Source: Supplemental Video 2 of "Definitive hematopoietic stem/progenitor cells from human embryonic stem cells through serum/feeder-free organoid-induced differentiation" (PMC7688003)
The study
The authors work on a two-step, serum- and feeder-free protocol for blood differentiation of human embryonic stem cells (H1 line). Cells are grown as embryoid bodies for 7 days, then plated in organoid differentiation medium with VEGF, where they attach and form organoid-like structures. The authors test which blood cells arise and image the structures.

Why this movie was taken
To follow cell dynamics in a live organoid. Undifferentiated cells were separately labelled at the AAVS1 locus with Cerulean (cyan), EGFP (green) or tdTomato (red), then mixed during embryoid body formation. Colour therefore marks which labelled starting population a cell descends from, not its cell type. Single panel; spectrally unmixed confocal imaging of 25 µm z-stacks with a 20x objective, 30 min between frames, days 12 to 15 of differentiation. The printed clock runs from 0 to about 71.5 h. Scale bar 100 µm; its length on screen differs between the first and last frames, so the displayed view changes magnification during the movie.

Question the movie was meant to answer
How do cells of each colour look, move and become arranged in the organoid over these three days?

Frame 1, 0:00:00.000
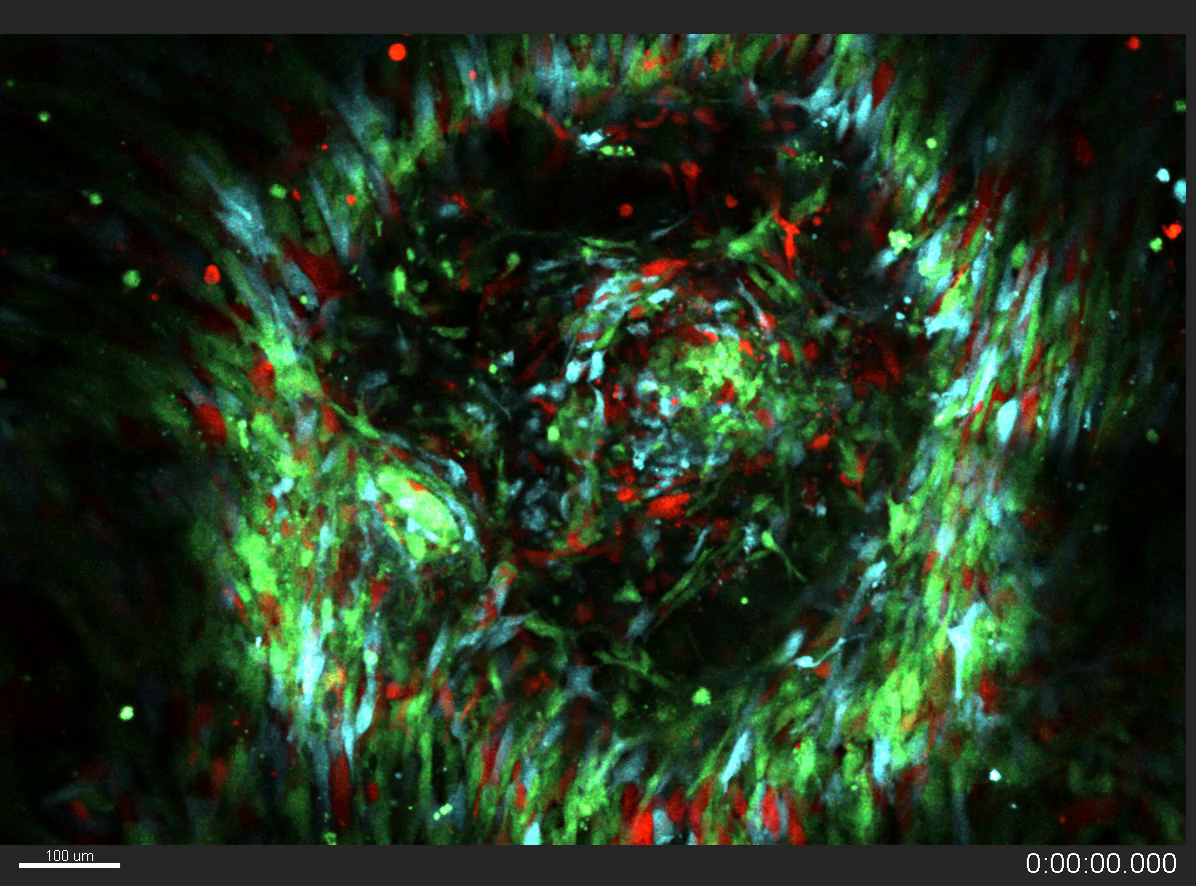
By day 12, five days after plating, the embryoid body has attached and formed a dense core surrounded by a looser zone, an aligned cellular collar and a thinning outgrowth. The hES cells were labelled at the AAVS1 safe-harbour locus and then mixed, so Cerulean, EGFP and tdTomato report ancestry, not fate, and cells sharing a label need not be one clone. In cultures like this, mesoderm gives rise to stroma and endothelium, and VEGF supports endothelial and haemogenic progenitors; haemogenic endothelium can round up and release blood cells. The movie asks whether the labelled populations stay mixed, sort or expand locally as cells move.

At present all three populations contribute to both core and collar, so none is confined to one compartment. Collar cells are elongated and lie parallel to their neighbours, probably stromal cells under shared tension. Slender, branched cells span the looser zone, which may be less empty than it looks because the stack covers only 25 µm. Within the collar's inner edge, a compact oval group is mostly EGFP-derived but includes tdTomato and Cerulean cells, suggesting local expansion or uneven mixing. Scattered round single cells could be blood cells, dividing cells or dying ones; shape alone cannot decide.

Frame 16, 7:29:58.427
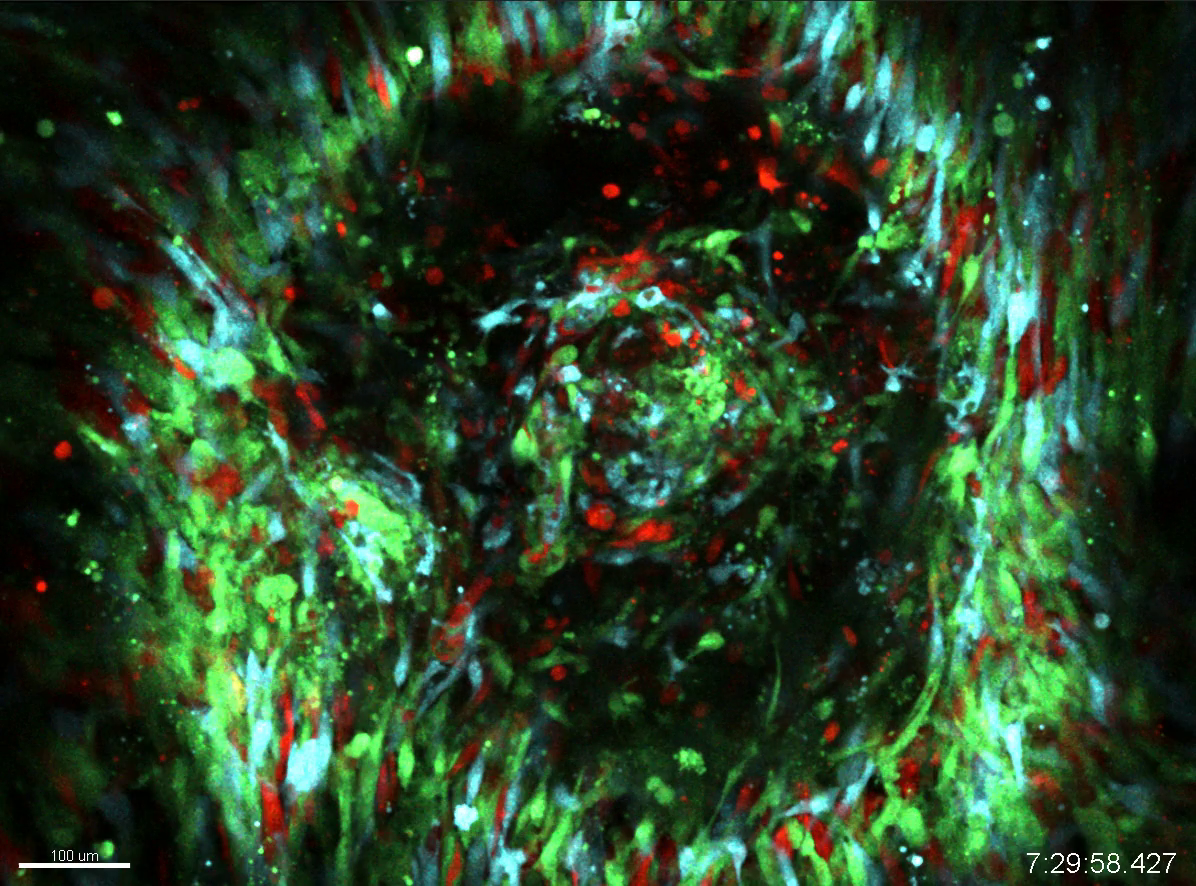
The organoid keeps its overall layout for 7.5 h while individual cells remodel within it. The collar and core persist, so cells seem to be moving within stable tissue rather than rebuilding it; the apparent enlargement is largely the closer display magnification. A branched tdTomato cell beside the core swings from pointing at the core to lying along it by about 2.5 h, trails a faint process, then shortens to a compact body by 5–6 h, as a migrating cell does when it probes and retracts. Round tdTomato cells become more evident nearby, but they may have moved into the imaged slice.

Along the core's rim, EGFP and Cerulean cells wall a blind-ended, tube-like structure about 40 µm wide, with small round tdTomato cells inside its tip. It holds its place, unlike the single cells around it. A vessel containing blood-like cells is possible; so is an epithelial duct or fold, and no marker decides.

The EGFP-rich oval group persists, yet its outline becomes ragged as Cerulean cells stand out along its edge and small EGFP particles surround it. That argues against simple expansion; local rearrangement with some cell fragmentation is more likely. All three populations remain intermingled, with no sign of sorting.

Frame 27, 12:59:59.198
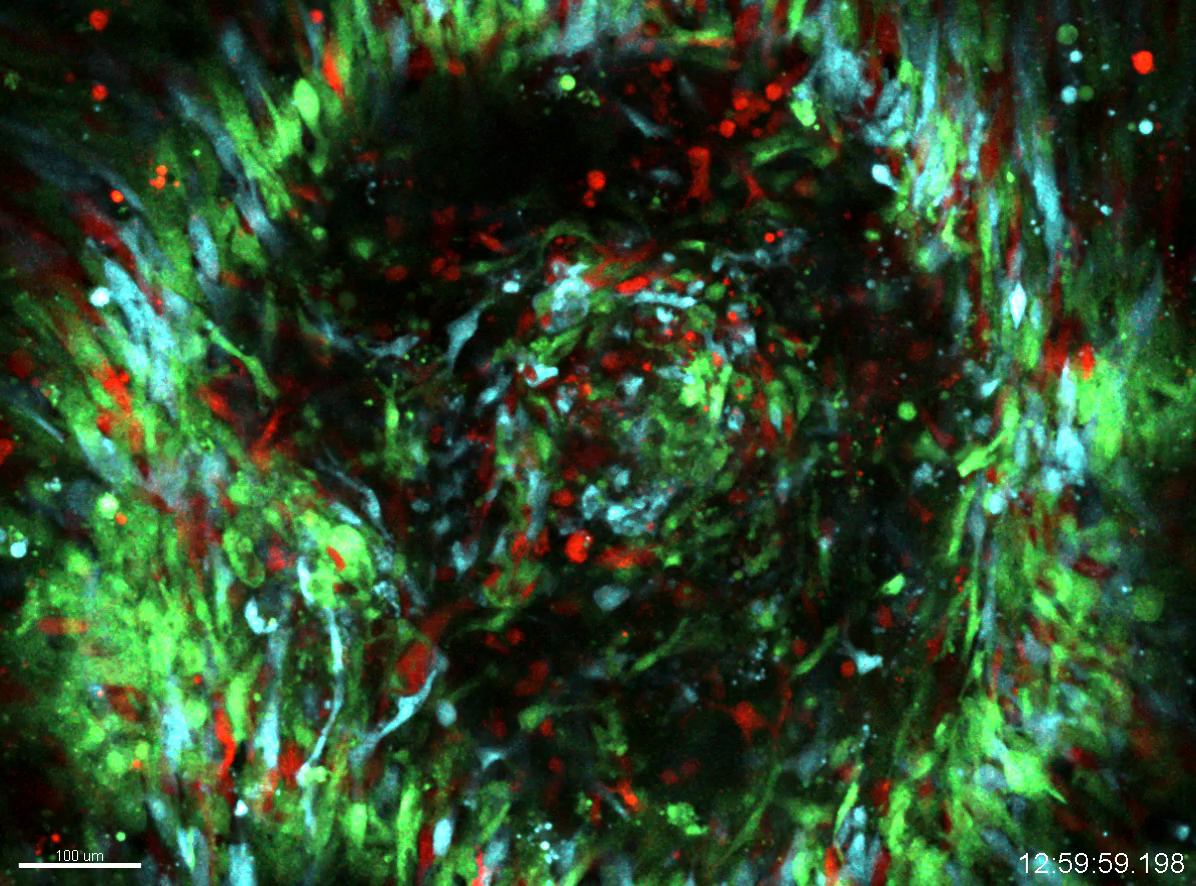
Individual cells are now leaving compact groups and migrating through the looser tissue while the organoid keeps its overall plan. From the oval group, Cerulean cells string out into a long, thin strand parallel to the collar, its tip advancing at roughly 30 µm per hour until 11 h, probably guided by aligned neighbours or matrix. The EGFP-rich part left behind becomes rounder and more compact, so the ragged edge noted earlier was partly the start of this exit. On the group's other side, though, an arc of Cerulean cells breaks into specks by about 9 h, probably by death, so exit and loss run side by side. An endothelial sprout could look similar to the strand, but no lumen is visible.

At the core's rim, a tdTomato cell sends a long process outward by about 9.5 h, then its body follows into the looser zone by 10 h. An EGFP cell at the collar's inner edge changes from spindle to compact to stretched, as crawling cells do.

The EGFP-rich collar beside the oval group broadens outward by roughly 60 µm, beyond the 10% magnification increase, through spreading, division or cells entering the slice. Motile cells carry all three labels, so movement is not specific to one starting population.

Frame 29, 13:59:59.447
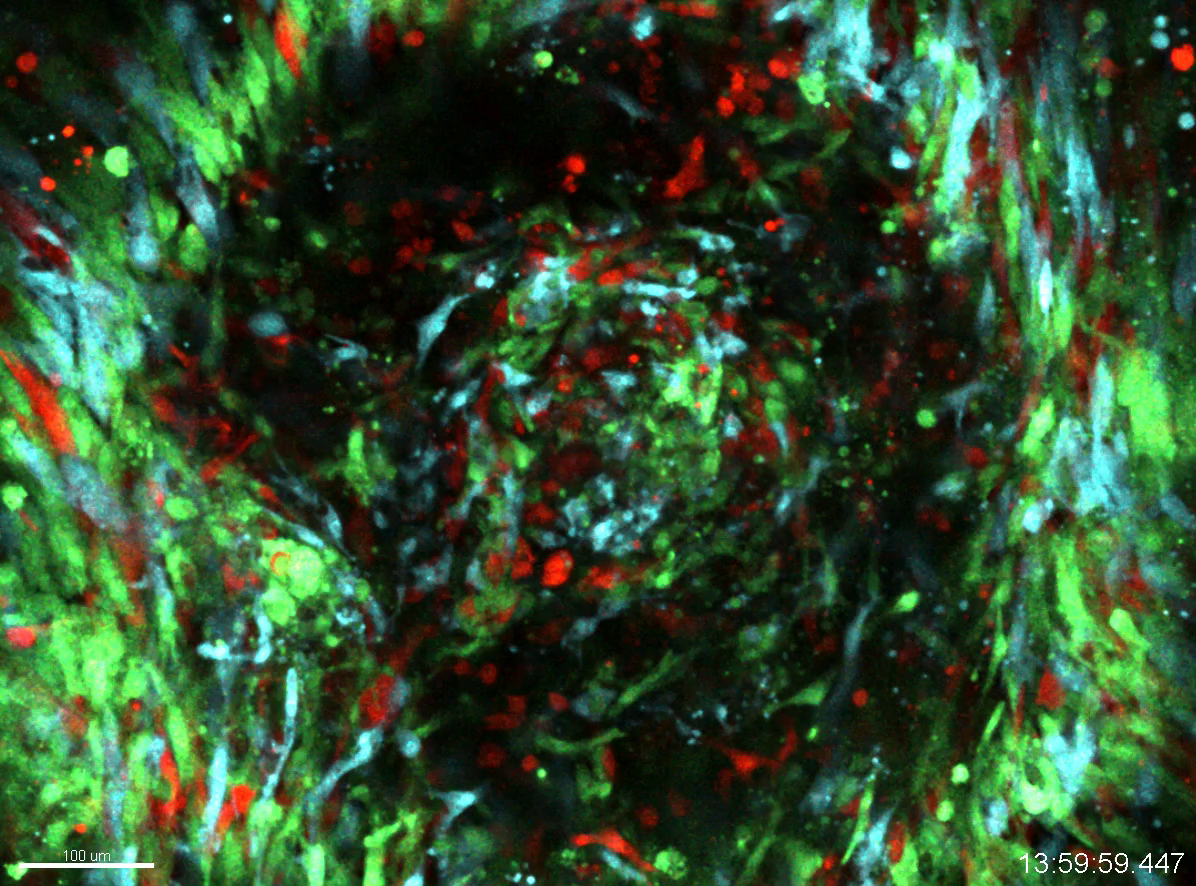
The Cerulean strand beside the oval group is breaking up into separately moving cells. Over the hour its lower cell loses contact with the group and ends as a slender body with a blunt upper end, as when a crawling cell releases its rear adhesions. The upper Cerulean part stays at the group's edge. Meanwhile, a hook-shaped Cerulean neighbour sends a thin sideways process toward it by 13.5 h, and by 14 h they look joined. This refines the earlier note: only part of the strand has left, and such rapid regrouping fits loosely attached cells better than a stable endothelial sprout.

Within the group, the EGFP cells become more distinctly rounded and lobed. A tdTomato cell beside them changes from a short rod to a crescent around one lobe, perhaps moulded by its neighbours; engulfment by a phagocyte is possible but unproven.

Between core and far collar, a compact Cerulean cell is replaced by a long spindle, probably the same cell stretching. The core and collar otherwise persist, with labels still mixed.

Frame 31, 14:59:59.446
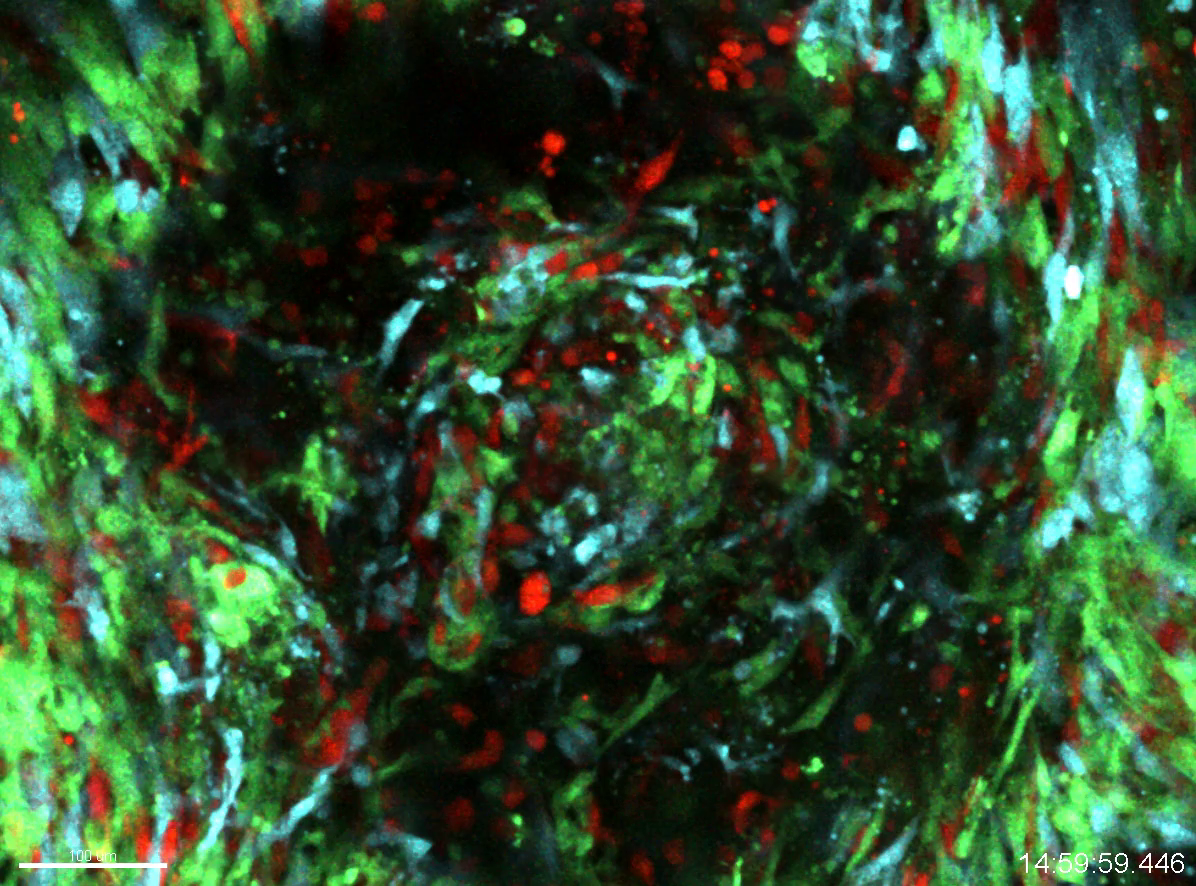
Cells bordering the core are remodelling quickly by extending and retracting processes, while the core and collar around them hold their arrangement. The long Cerulean spindle between core and far collar shrinks to a short thin rod within the last half hour, as a cell withdrawing its processes or slipping out of the slice would. Beside it and nearer the core, a second, feathery Cerulean cell gathers into a broad body with several branches, as mesenchymal cells do when they probe in new directions. Above the core, a blunt tdTomato cell becomes a tapered spindle with a thin tail toward the core, consistent with polarised crawling.

In the oval group, the tdTomato crescent straightens, then becomes a compact oval over an EGFP lobe. Such reshaping suggests a pliable, whole cell lying on or squeezed between neighbours; engulfment remains possible because a shallow stack cannot separate overlap from uptake.

The Cerulean bridge beside the group persists, so that contact has lasted at least half an hour, while the detached Cerulean cell moves slightly farther away. Labels remain intermingled; the overall enlargement is display magnification, not growth.

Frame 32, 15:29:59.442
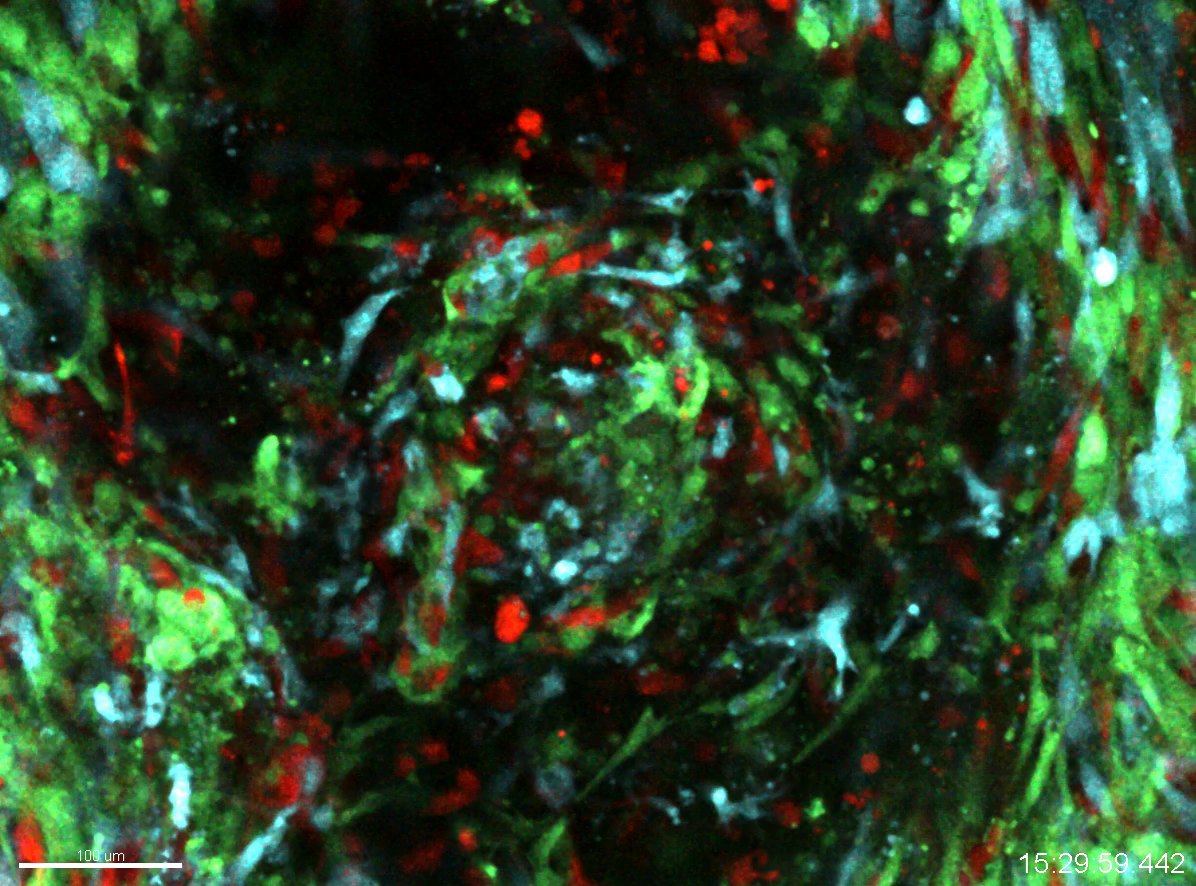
Cells in the looser zone keep reshaping quickly within an otherwise stable organoid. At the collar's inner edge, a branched tdTomato cell is replaced by a long, thin process with a small knob at its core-facing end. It is probably the same cell, having withdrawn its side branches and stretched along one axis, as polarising mesenchymal cells do. Beside it, an EGFP spindle spreads a forked foot that appears to meet a Cerulean cell, so contacts form between labelled populations. Nearer the core, a cross-shaped EGFP cell pulls in its lower process and becomes blunter, whereas the branched Cerulean cell below the core largely holds its position.

In the oval group, the tdTomato oval becomes a cap at the lobe's rim. This fits a cell sliding over or under its neighbour slightly better than engulfment. The Cerulean bridge persists but looks fainter. Above the core, the bright tdTomato spindle has gone, leaving only a dim compact cell nearby; retraction or movement out of the slice could explain this.

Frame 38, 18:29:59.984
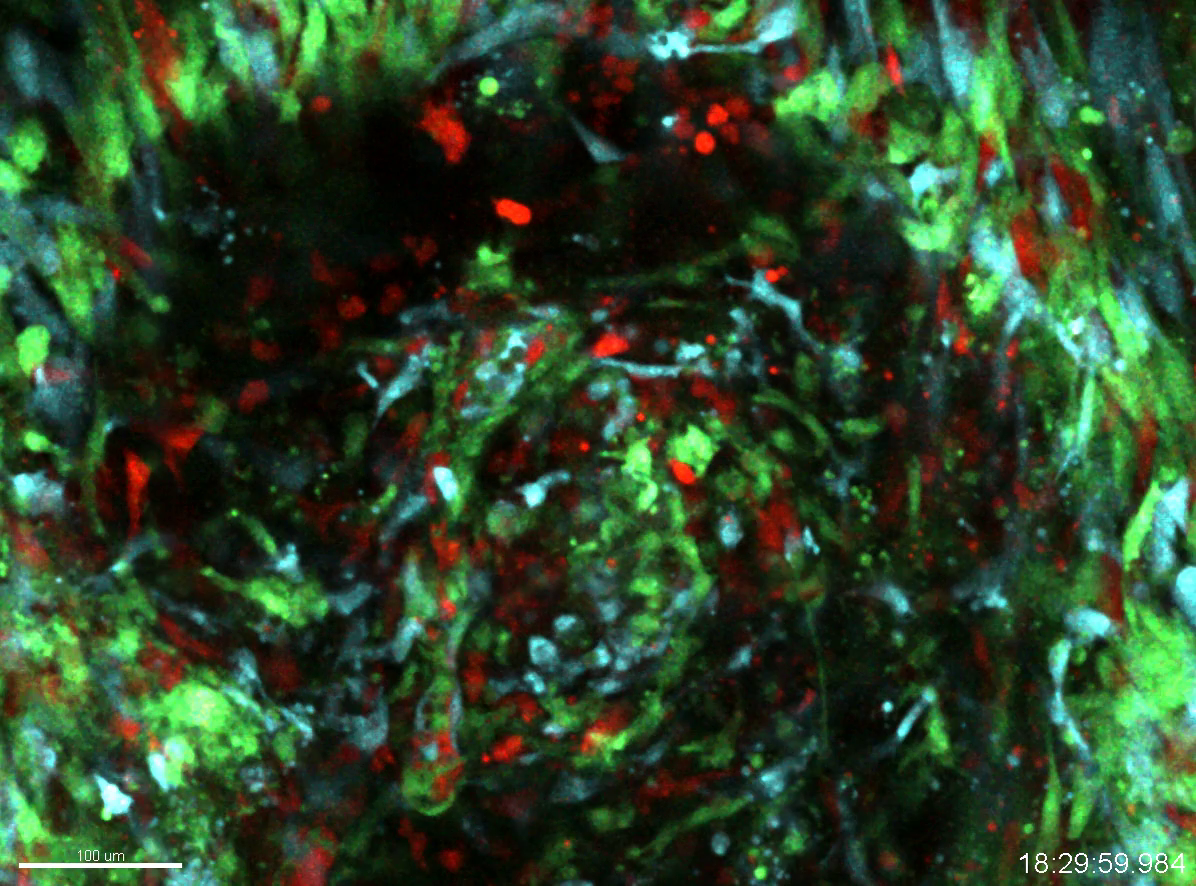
Rounded and crawling cells are changing state within an organoid whose core and collar persist; the shift exposing more collar in the last hour moves the whole field, so it is not tissue migration. In the oval group, the tdTomato cap stretches by 16.5 h and reaches the group's edge by 17 h, leaving the EGFP lobe intact. This weakens the earlier engulfment idea and favours a cell sliding past its neighbours. The hook-shaped Cerulean neighbour compacts and loses its bridge by about 17 h, so that contact was transient. The Cerulean cell that had detached from the strand turns patchy by 16 h and is a scatter of specks by 17–18 h, so leaving the group probably ended in its death.

At the core's lower rim, a large round tdTomato cell becomes ragged, then small pieces by 17 h, probably apoptotic fragmentation, although separating blood-like cells could look similar. Above the core, a tdTomato cluster separates into a spread cell and a compact one; division is possible, but two overlapping cells parting is as likely. The tube-like structure at the core's rim, by contrast, is still there, its EGFP and Cerulean wall enclosing small tdTomato cells.

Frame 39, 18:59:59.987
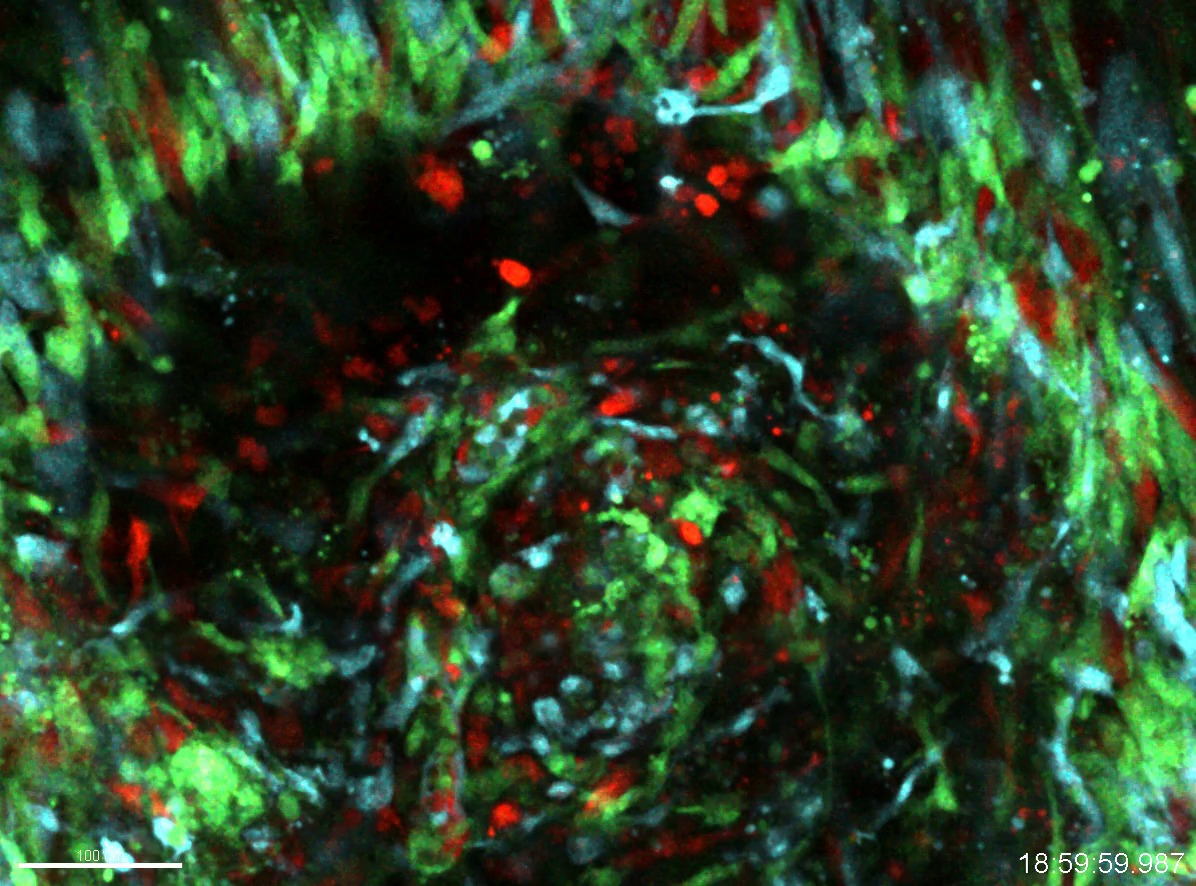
One EGFP cell at the inner edge of the collar appears to be finishing a slow death while its neighbours keep crawling. Beads have budded around its body for at least the past 1.5 h; within this half hour the remaining lobed body gives way to a loose cluster of small round beads. That pattern fits prolonged apoptotic blebbing into membrane-bound bodies; vesicle shedding is possible, but no intact cell body remains clear, and without a death marker this stays an inference.

Nearby, a branched Cerulean collar cell becomes a spindle aligned with the collar and loses its core-facing branch, probably guided by neighbouring cells or matrix. At the core's rim, another Cerulean cell thins and lengthens, its far end now meeting a mixed Cerulean and EGFP cluster. Above the core, a blunt EGFP cell pushes a tapered process almost to the compact tdTomato cell, which itself hardly moves relative to its surroundings.

The field shifts as a whole again, so this is not tissue migration; core, collar and label mixing persist.

